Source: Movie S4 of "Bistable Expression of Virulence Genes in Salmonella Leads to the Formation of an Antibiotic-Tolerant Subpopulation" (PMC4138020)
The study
The authors grow clonal Salmonella typhimurium in a microfluidic device, follow single cells by time-lapse microscopy, and ask whether expression of the type three secretion system 1 (ttss-1) virulence genes is related to what happens to a cell exposed to antibiotics.

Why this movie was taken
It covers the higher ciprofloxacin dose, 10 µg/ml, in the range measured in treated patients. The cells are a flagella mutant (used so cells stay in the channels) carrying a plasmid with GFP under the sicA promoter, a reporter of ttss-1 expression. Phase contrast is overlaid with GFP (green). Eight narrow channels are in view, closed at the bottom and opening at the top into a wider trench with flowing medium; progeny can be pushed out there. The printed label gives the current medium: LB, spent LB (filtered used medium, chosen to induce ttss-1), spent LB with ciprofloxacin, then LB. 37°C; one frame per 5 min, 0 to 16.5 h on the printed clock (hh:mm:ss). Scale bar 4 µm.

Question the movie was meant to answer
How do individual cells grow, divide and fluoresce in each medium, and is a cell's fate related to its GFP signal?

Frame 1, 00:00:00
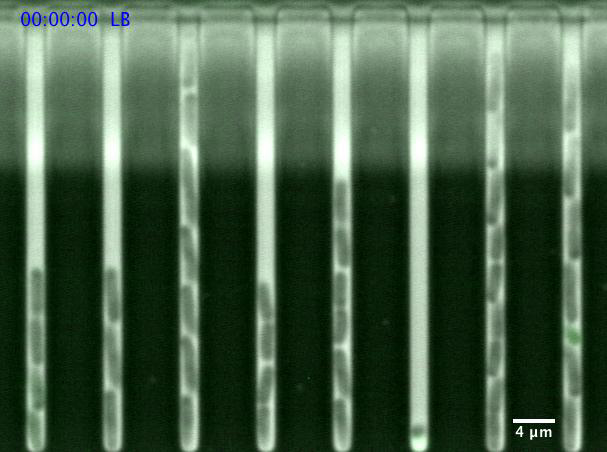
Each channel houses a short lineage of clonal *Salmonella*: the cell at the closed end stays put while its descendants grow, divide and are pushed toward the flowing medium, which reaches them by diffusion. In this species, ttss-1 builds the needle complex that injects effectors into host gut cells. Other work shows that its regulatory network switches on in only part of a clonal population and that expression slows growth. GFP from the sicA promoter reports that switch, although stable GFP outlasts promoter activity and is lost mainly through dilution by growth. Ciprofloxacin traps gyrase and topoisomerase IV on DNA, causing breaks, so the experiment can ask whether a cell's expression or growth state before exposure is related to its fate.

In fresh LB the population is mostly ttss-1-off: most cells are smooth rods about 4–5 µm long without visible GFP, and a few are pinched near the middle, consistent with division. Expression already varies, since the two innermost cells of the first lineage are weakly GFP-positive, and one short, rounded body in the last channel has a clear signal. That signal may be left over from earlier expression. The sixth channel holds only a small dark body at its closed end, whose viability is unclear. Growth rate cannot be judged from one frame.

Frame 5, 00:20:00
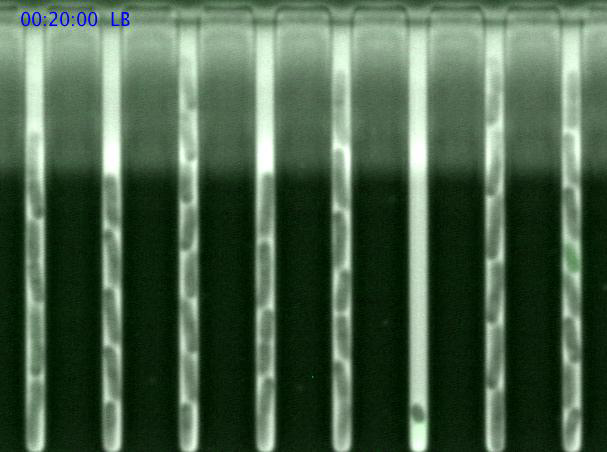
Fresh LB is supporting rapid growth: the second lineage goes from three cells to five, and its combined length rises about 1.5-fold in 20 minutes. The first and fourth lengthen about 1.6–1.8-fold, so doubling times are roughly 25–35 minutes. Cells elongate, pinch and separate asynchronously, and growth from the closed end outward carries descendants toward the trench. Deep cells keep up, so nutrients are evidently diffusing far enough in.

The weakly GFP-positive inner cells of the first lineage have become longer and fainter, as expected if leftover GFP is diluted while the sicA promoter is quiet. No other lineage has clearly switched on. The positive body in the last channel keeps its signal while being pushed outward; it has lengthened from about 2 to 3 µm without visible division, suggesting a living cell, probably growing. The body in the sixth channel has moved off the closed end without dividing or clearly enlarging; probably it is dormant or dead and drifting passively.

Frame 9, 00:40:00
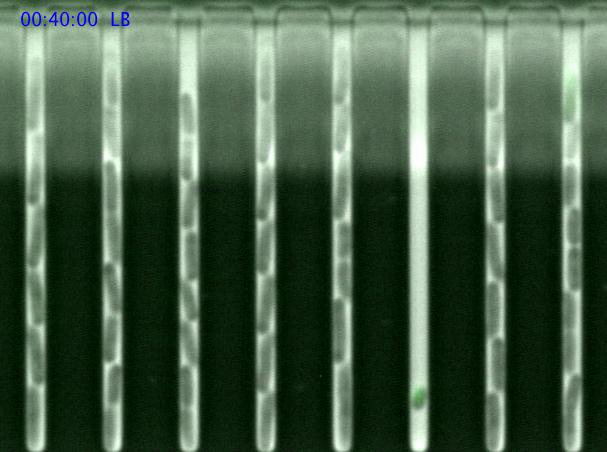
Fresh LB still supports fast growth, and the seven growing lineages now extend close to the trench. Before filling its channel, the fourth lengthened about 1.4-fold in 10 minutes, a doubling time near 20 minutes. Growth now pushes cells out: the third lineage has lost its outermost cells into the trench. The first lineage's weak GFP has faded into the background, supporting dilution with little new synthesis. The positive cell in the last channel has lengthened about 1.5-fold, so it is growing despite carrying GFP, and neighbours beneath it have pushed it almost to the exit.

The sixth-channel body drifts inward, then outward, without clearly enlarging, which fits passive movement. It now carries GFP, but probably did before: the glow beside it at 20 minutes is best explained by drift between the phase and fluorescence exposures. Retained GFP suggests an intact, non-growing cell, making "dead" less likely than I suggested, though viability remains untested.

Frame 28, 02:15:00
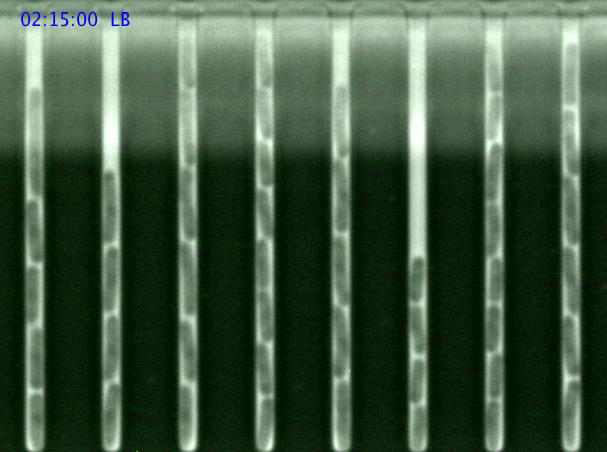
The GFP-positive cell in the sixth channel leaves its lag and founds a lineage, so my reading of a non-growing, possibly dead body was wrong: it was a viable cell slow to resume growth. It clearly elongates by 01:10, appears as two cells by 01:30 and gives four by 02:15. Total length rises about eightfold over the interval, with the doubling time shortening from roughly 30 to just over 20 minutes, matching the other lineages early on.

GFP fades progressively in its descendants and is no longer distinguishable; about three doublings of dilution with little new sicA-driven synthesis would explain this. The cell probably carried ttss-1 expression and a slow state over from the preceding culture, and fresh LB reversed both.

The other seven lineages keep dividing without visible GFP and shedding cells: the positive cell near the last channel's exit is gone by 00:55, and the second lineage loses its outer cells shortly before 02:15.

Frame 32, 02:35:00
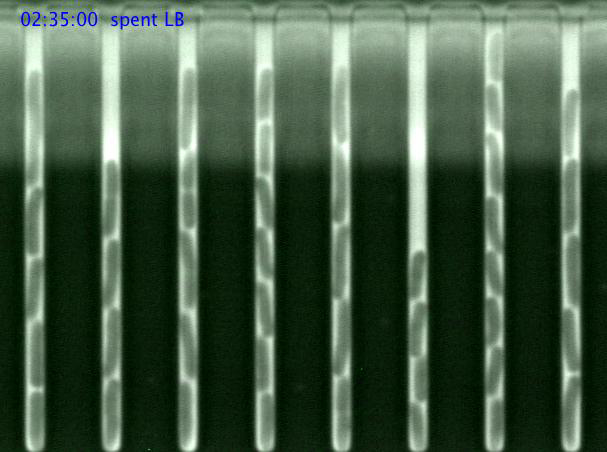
The switch to spent LB almost halts growth within minutes. The sixth lineage, which had been doubling in just over 20 minutes, lengthens only about 3%, nearly all by 02:25, and stays at four cells. The first and second lineages grow about 5% in the first five minutes, then the first levels off and the second shortens very slightly. Cells at every depth stall together, so the change reaches the closed ends quickly. A cell midway along the third lineage is constricted by 02:20 but has not visibly separated by 02:35, suggesting that division stalls too.

Depleted nutrients probably trigger the stringent response: ppGpp curbs ribosome synthesis. The third, fourth and eighth lineages lose outermost cells early, more likely swept away by flow than pushed by growth.

No cell is visibly GFP-positive yet. Even if the HilD–HilA–InvF cascade is starting, sicA-driven GFP must be made and mature; with little growth, any new GFP should then accumulate undiluted.

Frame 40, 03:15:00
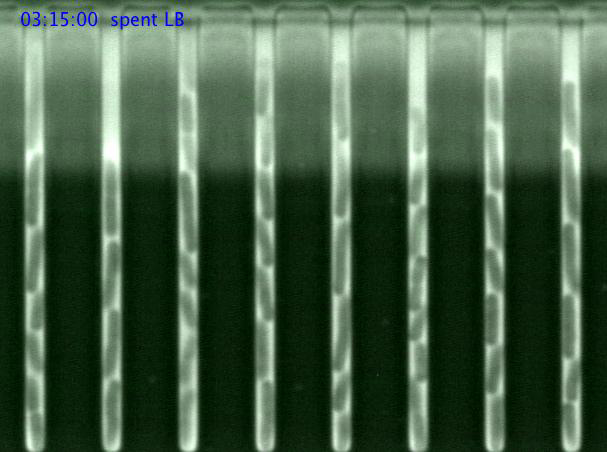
The stall in spent LB proves transient for some lineages, so my reading of a near-uniform halt now holds only for the first minutes. The sixth lineage stays flat until about 02:40, then resumes: four cells become about seven by 03:15, with a doubling time of roughly 35–40 minutes, against just over 20 in fresh LB. This fits a diauxic-type lag, with cells probably inducing amino acid synthesis or uptake of leftover peptides.

Recovery is uneven. The innermost cells of the first and eighth lineages grow only about 1.2-fold yet divide, leaving cells nearer 3.5 µm than 6 µm. Division thus continues while growth lags, as in other bacteria entering poor medium. The second and seventh lineages barely grow. Access to medium alone doesn't explain this, since the second column is also short.

No cell is clearly GFP-positive, even among the sixth lineage's formerly positive descendants; sicA-driven GFP is either not induced yet or still below detection.

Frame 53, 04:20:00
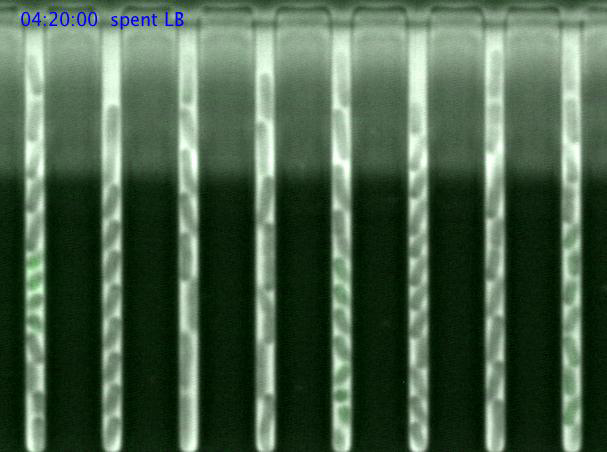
Spent LB has now induced ttss-1, but only in part of the population. sicA-driven GFP first becomes visible around 04:00 in the first, fifth and eighth lineages, roughly 100 minutes after the switch, then strengthens. GFP must be made and mature, so the promoter probably fired earlier. Positive cells lie side by side, with GFP-negative relatives in the same channel; since neighbours are usually close kin, an inherited or shared state probably biases the HilD–HilA–InvF switch. The once-positive sixth lineage stays dark, showing no visible lasting memory.

Division still outpaces elongation: the second lineage goes from four cells to about nine while lengthening only about 1.35-fold before losing cells, so its poor growth earlier was a longer lag. The positive cells are among the shortest, about 2 µm, and the first lineage's cluster extends little while being pushed outward. That fits slow growth, though equally short GFP-negative cells show that shortening alone does not set expression.

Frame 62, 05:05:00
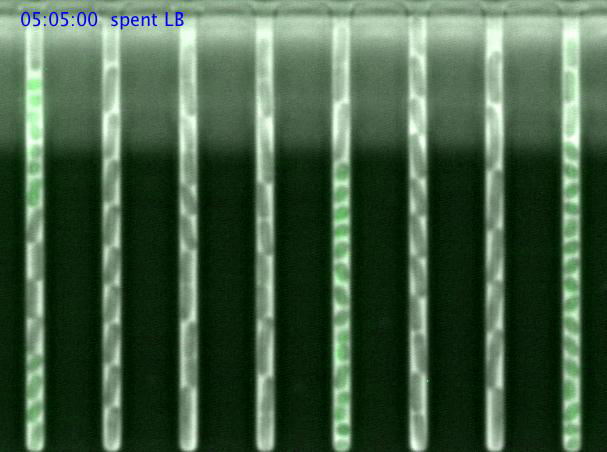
The ttss-1 switch is now spreading and strengthening, but mostly within particular lineages. Nearly all cells in the inner two-thirds of the fifth and eighth channels become GFP-positive, with neighbours brightening together, which supports an inherited or shared bias. The first lineage's innermost cells turn positive by about 05:00, while GFP-negative relatives separate them from the earlier cluster, so the switch also fires independently within a family. The second, fourth, sixth and seventh lineages stay dark in the same medium.

Growth now diverges between the states. Negative cells in the sixth lineage have lengthened again, while positive cells stay about 2 µm or shorter. The first lineage's inner, initially negative segment roughly doubles, pushing the positive cluster outward. The fifth's positive block lengthens only about 1.35-fold by 05:00, then gains 12% in five minutes as the channel mouths shift outward, so that last step is probably partly mechanical. The contrast fits a growth cost of expression, although slow growth could also favour induction or simply concentrate stable GFP. A weakly positive pair in the third lineage appears around 04:40 and is expelled by 05:05, leaving only dark kin.

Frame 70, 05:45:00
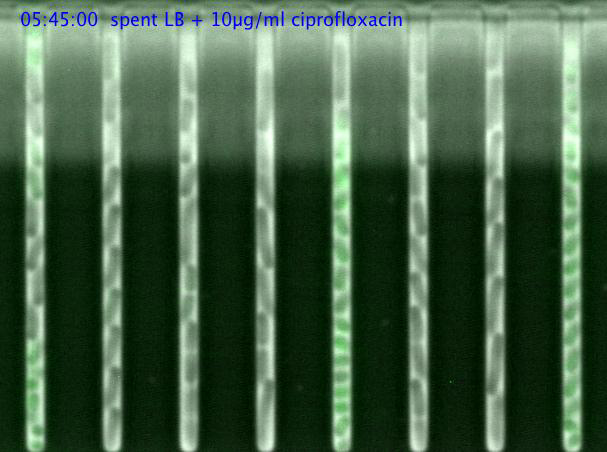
Ciprofloxacin reaches the medium by 05:10, but the lineages neither stop nor lyse at once. Cells in both states still grow and divide: the first lineage's initially dark middle segment lengthens about 1.7-fold and pushes most of the outer GFP-positive cluster into the trench. Its innermost positive cells lengthen only about 1.15-fold, though they divide into shorter cells, and the fifth lineage's positive block gains about 1.2-fold. The growth difference between states therefore carries into drug exposure.

Outward displacement in the first lineage slows after about 05:25, possibly as damage accumulates. Ciprofloxacin-trapped gyrase and topoisomerase IV should be blocking replication and inducing SOS, whose inhibitor SulA blocks FtsZ-driven division. No widespread filamentation is visible yet; most dark cells keep similar lengths.

GFP persists in positive cells but, being stable, does not prove viability. The second, fourth, sixth and seventh lineages remain dark. Forty minutes is too early to relate fate to expression.

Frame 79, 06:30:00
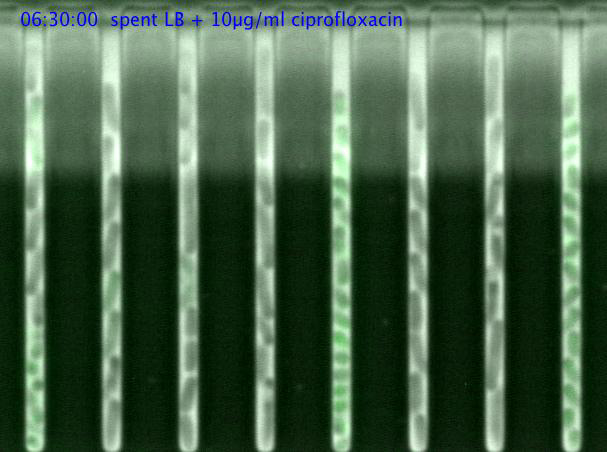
By 80 minutes in ciprofloxacin, elongation is failing in both expression states, so the earlier growth difference has largely collapsed. The first lineage's inner GFP-positive segment and its dark middle segment each lengthen only about 1.15-fold or less in 45 minutes, and the fifth's positive block about 1.05-fold. Trapped gyrase and topoisomerase IV, with the resulting DNA breaks, are the likely cause, although spent LB is also becoming poorer support for growth than when lineages first recovered, if they deplete it locally.

Gene expression has not stopped: neighbouring cells midway along the second and third lineages become weakly GFP-positive. This may be new sicA-driven synthesis or maturation of GFP made before exposure. I called the second lineage dark at 05:45, but faint signal was probably already emerging there.

Some dark cells now fail abruptly. In the seventh lineage one shortens from about 6 to 4 µm between 06:10 and 06:15, another follows by 06:25, and the fourth's innermost cell by 06:30, each leaving a phase-bright gap. In E. coli, fluoroquinolones cause such cytoplasmic condensation through membrane damage, often before lysis (PMC8055701). No widespread filamentation is visible, and the intact cells' fate must await drug removal.

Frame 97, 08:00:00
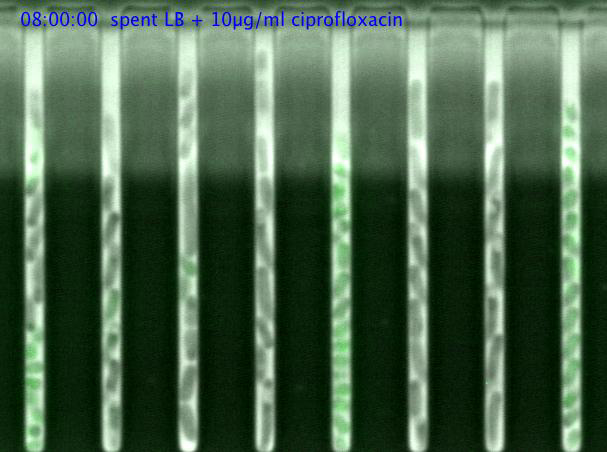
Net growth has now stopped in GFP-positive and GFP-negative cells alike, and more cells collapse one by one. A third cell in the seventh lineage shrinks by 06:55 and the second's innermost by 07:10, each losing roughly a third to nearly half its length. A weakly positive cell in the second condenses from about 4 µm to under 2 µm by 07:55. The third lineage's positive cell compacts at 07:00, roughly doubling its peak GFP, so its brightening is concentration rather than new expression. Such asynchronous collapse fits drug-induced membrane damage and loss of turgor; similar events would be hard to score in the crowded bright groups.

No lineage clearly lengthens. The fifth's positive column shortens by about 10% and the eighth's slightly, while the first's inner positive segment keeps its length. Ciprofloxacin probably adds to starvation here: SulA can block division, but filaments form only if mass keeps increasing. The third's long, dark cell indeed stays about the same length.

Faint GFP emerges in the sixth lineage's outermost cell from about 06:55 and in the second's innermost from about 07:05. The fourth and seventh remain dark. Shared arrest still conceals which intact cells can recover.

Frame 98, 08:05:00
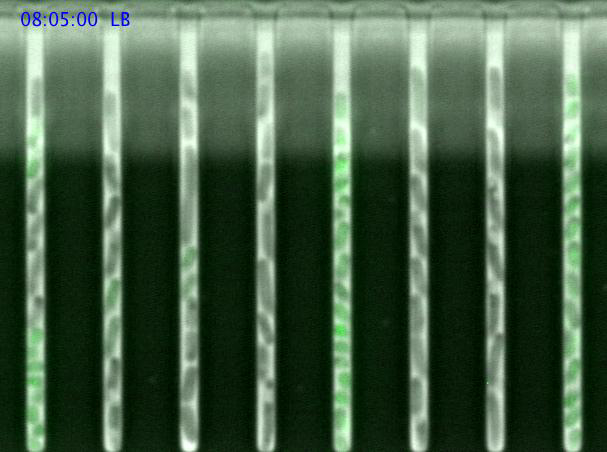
Return to fresh LB shifts nearly every lineage outward within five minutes, and one collapsed cell re-expands. The dark sixth lineage extends about 5% and the GFP-positive fifth and eighth about 8–12%, but the first's inner positive segment and the third's innermost cells hardly move. The channel mouths also shift outward by about 0.7 µm, as they did when ciprofloxacin was added, a switch that should barely change osmolarity. Much of the displacement is therefore probably a pressure or flow disturbance rather than growth.

The weakly positive cell in the second lineage is different: it goes from under 2 µm to about 4 µm, close to its length before condensing. Water re-entering a cell whose envelope still holds would explain this, if fresh LB has lower osmolarity than the spent medium. In E. coli, hypoosmotic shock reverses condensation only transiently and in a minority of cells (PMC8055701). The dark collapsed cells in the second, fourth and seventh lineages stay shrunken.

The third lineage loses its outermost cell. Positive cells keep their GFP and no new lysis is evident, so this first response does not identify survivors; only continued elongation would establish regrowth.

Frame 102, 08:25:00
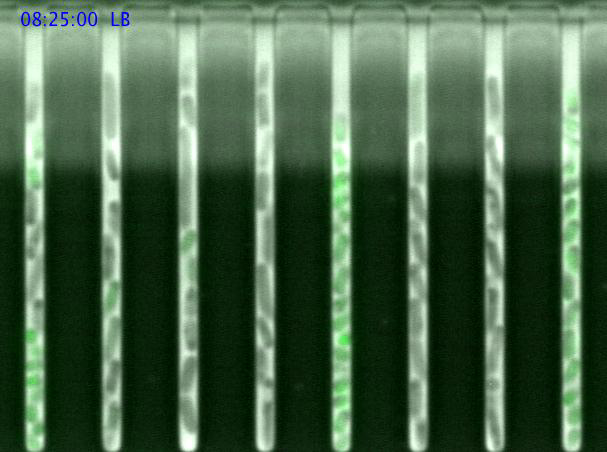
The first response to fresh LB does not develop into regrowth. Over 20 minutes the GFP-positive fifth and eighth lineages retract by about 4–7%, and the first, fourth and sixth by a few percent, while the channel mouths drift back toward their earlier position. The 08:05 shift was therefore probably mainly a physical disturbance of the chamber, with osmotic swelling as a possible addition.

The condensed cell that re-expanded in the second lineage keeps its length of about 4 µm, so its recovery is not just displacement. Regained turgor suggests a working membrane but not yet growth. Outer cells of that lineage drift outward while the positive cells deeper in stay put. The third lineage's long dark cell moves outward but is hardly longer; the cells beneath it span slightly more of the channel, through slight elongation or looser packing.

In the first LB phase, lineages doubled in 20–35 minutes. Now no division is evident in either expression state, probably because DNA breaks and trapped topoisomerases outlast the drug's removal. Positive cells retain GFP without visible dilution, and no survivor is identifiable yet.

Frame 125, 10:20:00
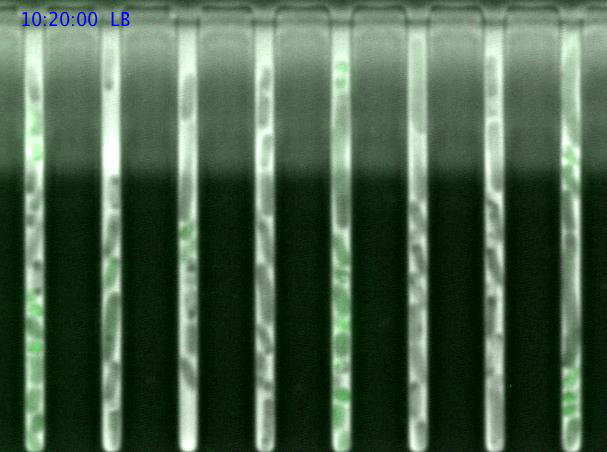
A few cells now resume growth, mostly in ttss-1-positive groups, after a lag of roughly an hour following drug removal. In the eighth lineage several GFP-positive cells elongate from about 09:00–09:20; the outer ones leave, and the innermost grows from about 3.5 µm at 08:55 to over 15 µm by 10:15. In the fifth, growth beneath the outer positive cells pushes them toward the exit. GFP fades in these elongating cells, as expected if stable protein is diluted with little new sicA-driven synthesis in LB, while stalled neighbours stay bright.

Growth is outrunning division: probably DNA damage still sustains SOS and SulA blocks FtsZ. Persisters of another fluoroquinolone in E. coli also filament before dividing (PMC6414640). By 10:20 a constriction appears near the outer end of the eighth's filament.

Weaker expression also accompanies growth: the second lineage's re-expanded cell lengthens and broadens, and the sixth's faintly positive outermost cell lengthens about 1.7-fold. Most dark cells change little. Expression does not ensure survival, since a positive cell in the fifth abruptly loses its GFP and outline at 10:05, probably by lysis. Slower growth before exposure could have limited damage, but survival still needs division.

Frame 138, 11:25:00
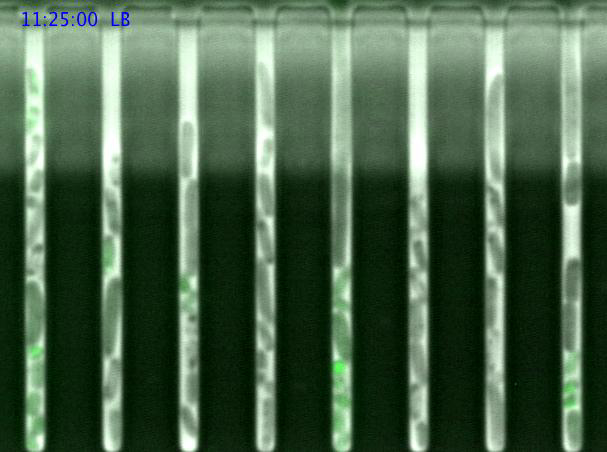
The eighth lineage supplies the first convincing survivor: its filament, grown from a ttss-1-positive group, begins to divide at 10:25. Cells about 4 µm long separate one after another from its outer end, and a break near its inner end by 11:15 leaves several much shorter cells at 11:25, without visible GFP. Probably enough DNA repair has finished for SOS to subside, SulA to be degraded and FtsZ to assemble again. The short bright neighbours beneath remain arrested.

Other positive kin die. A cell in the fifth disappears between 10:20 and 10:25, and one in the first loses its GFP between 10:40 and 10:45, probably through lysis. Beside the latter, a positive cell becomes long and broad as its signal dims, pushing outer kin outward. The fifth's filament remains undivided, while its brightest neighbour rounds up and brightens further, probably by condensing.

Elongation alone is not recovery: the second lineage's faintly positive, re-expanded cell reaches about 7.5 µm without dividing, and a dark cell in the seventh lengthens roughly 1.5-fold. The sixth's faintly positive elongating cell leaves by 11:10, fate unknown. The third lineage mainly slides inward into empty space.

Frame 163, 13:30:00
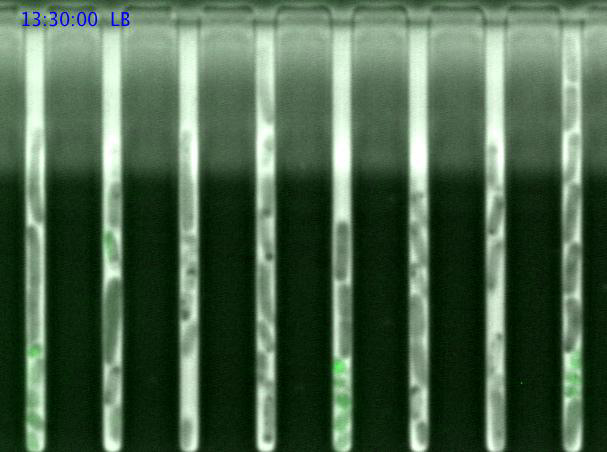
Three lineages now recover through divided descendants of ttss-1-positive groups. The eighth's two inner survivor cells nearly triple in combined length by 12:05, doubling about every 25 minutes as before treatment, then fill and shed from their channel as similar-sized rods. The first's broad cell becomes a filament by 12:30, loses its outer part and leaves two long cells by 13:30. In the fifth, the old filament leaves, but a deeper, once-positive cell elongates, expels outer positive kin and yields shorter cells. All lose visible GFP, consistent with dilution and little new synthesis; division suggests SOS is subsiding.

Their bright neighbours stay arrested, so expression does not guarantee recovery. The third's positive cell compacts, then loses its signal between 13:10 and 13:30 without growing, probably through membrane failure.

No dark lineage shows sustained division: the fourth and sixth barely change, and the seventh's elongated cell exits, fate unknown. Survivors favour positive groups here, but these few related cells cannot establish causation.

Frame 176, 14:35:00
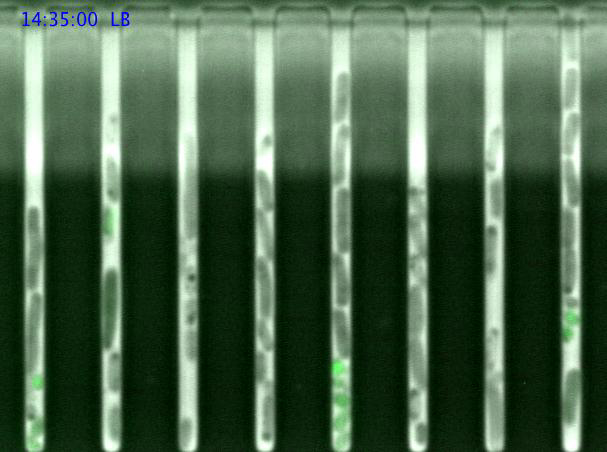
The drug-damaged survivors are returning from filamentous growth to a regular division cycle. The fifth lineage's two long, GFP-negative descendants more than double in combined length by 14:00 (doubling in roughly 25–30 minutes), then shed cells and leave five similar rods. The first also sheds cells, and its long cell divides into rods about two-thirds its length, consistent with restored FtsZ-driven division. The eighth remains productive.

Recovery is still staggered: beneath the eighth's bright arrested neighbours, a dim innermost cell lengthens about 1.15-fold, from 4.8 to 5.5 µm, and moves off the closed end, displacing them outward. It may be another late riser, but division is not evident and the space opening beneath it shows that passive drift contributes. Bright cells in the fifth stay compact and arrested. The first's positive group thins as a dim member fades, possibly from lysis.

The second lineage's broad, faintly GFP-positive cell neither elongates nor divides now, so large size alone does not mean recovery. The dark third, fourth, sixth and seventh lineages show no sustained growth; the fourth merely loses its outer cell. The association with ttss-1 strengthens little, because the new progeny come mainly from the same few survivors.

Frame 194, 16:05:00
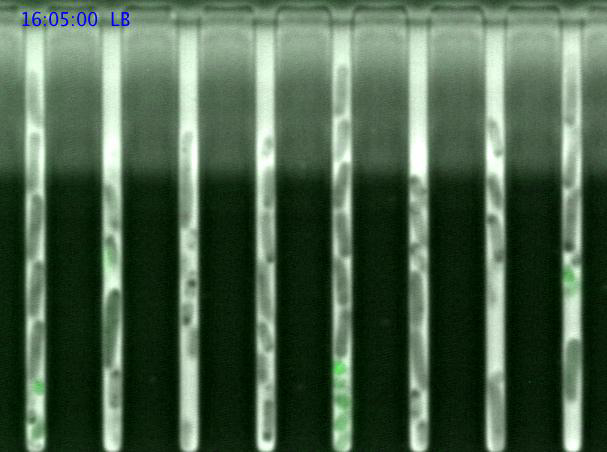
Recovery is now a return to normal physiology for the same few survivor families. The first lineage's two long cells fill their channel by about 15:05, doubling in roughly 30 minutes, and by 16:05 shedding and division leave five rods, each about a third shorter than those parents. The fifth's rods also become shorter and more numerous, consistent with SOS easing and FtsZ-driven division again keeping pace with growth. All these descendants lack visible GFP, as expected with ttss-1 quiet in LB.

The eighth lineage's dim innermost cell now looks less like a late riser: it lengthens only about 1.15-fold in 90 minutes while space opens beneath it, so passive outward drift probably explains much of its displacement. The second's broad cell likewise stays undivided, and its faintly GFP-positive innermost kin loses its signal and phase contrast at about 15:15, probably by lysis. Bright neighbours remain arrested, with GFP undiluted.

Two dark cells in the sixth lineage creep forward, together lengthening about 1.15-fold and pushing paler kin outward, but they do not divide. Some dark cells therefore keep a little growth capacity without recovering, and the bias toward ttss-1-positive groups persists without new independent survivors.

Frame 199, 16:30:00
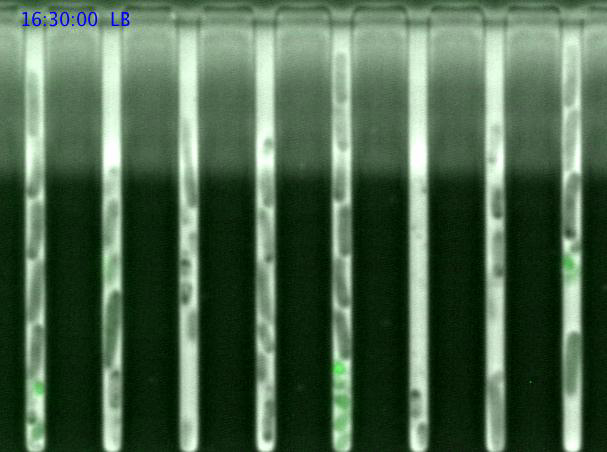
The sixth lineage abruptly loses most of its dark cells between 16:20 and 16:25, including the two that had been slowly lengthening, leaving just two small cells at the closed end and a few specks. Simultaneous loss of several cells fits passive washout better than growth-driven expulsion, since the remaining inner cells barely move. Collective lysis is less likely but cannot be excluded, so the lost cells' fate is unknown.

The same GFP-negative survivor families in the first, fifth and eighth lineages keep replacing the cells they shed, maintaining chains of similar rods, as expected once DNA repair and division are restored. Bright neighbours in these channels remain compact and undivided. The eighth's dim innermost cell lengthens at most slightly, and the second's broad cell stays undivided. The seventh's outer dark cell pales, possibly through lysis.

By the end, sustained recovery has come only from ttss-1-positive groups, though most positive cells did not regrow. This fits a protective effect of slow growth before exposure, but related survivors from three channels cannot prove causation.

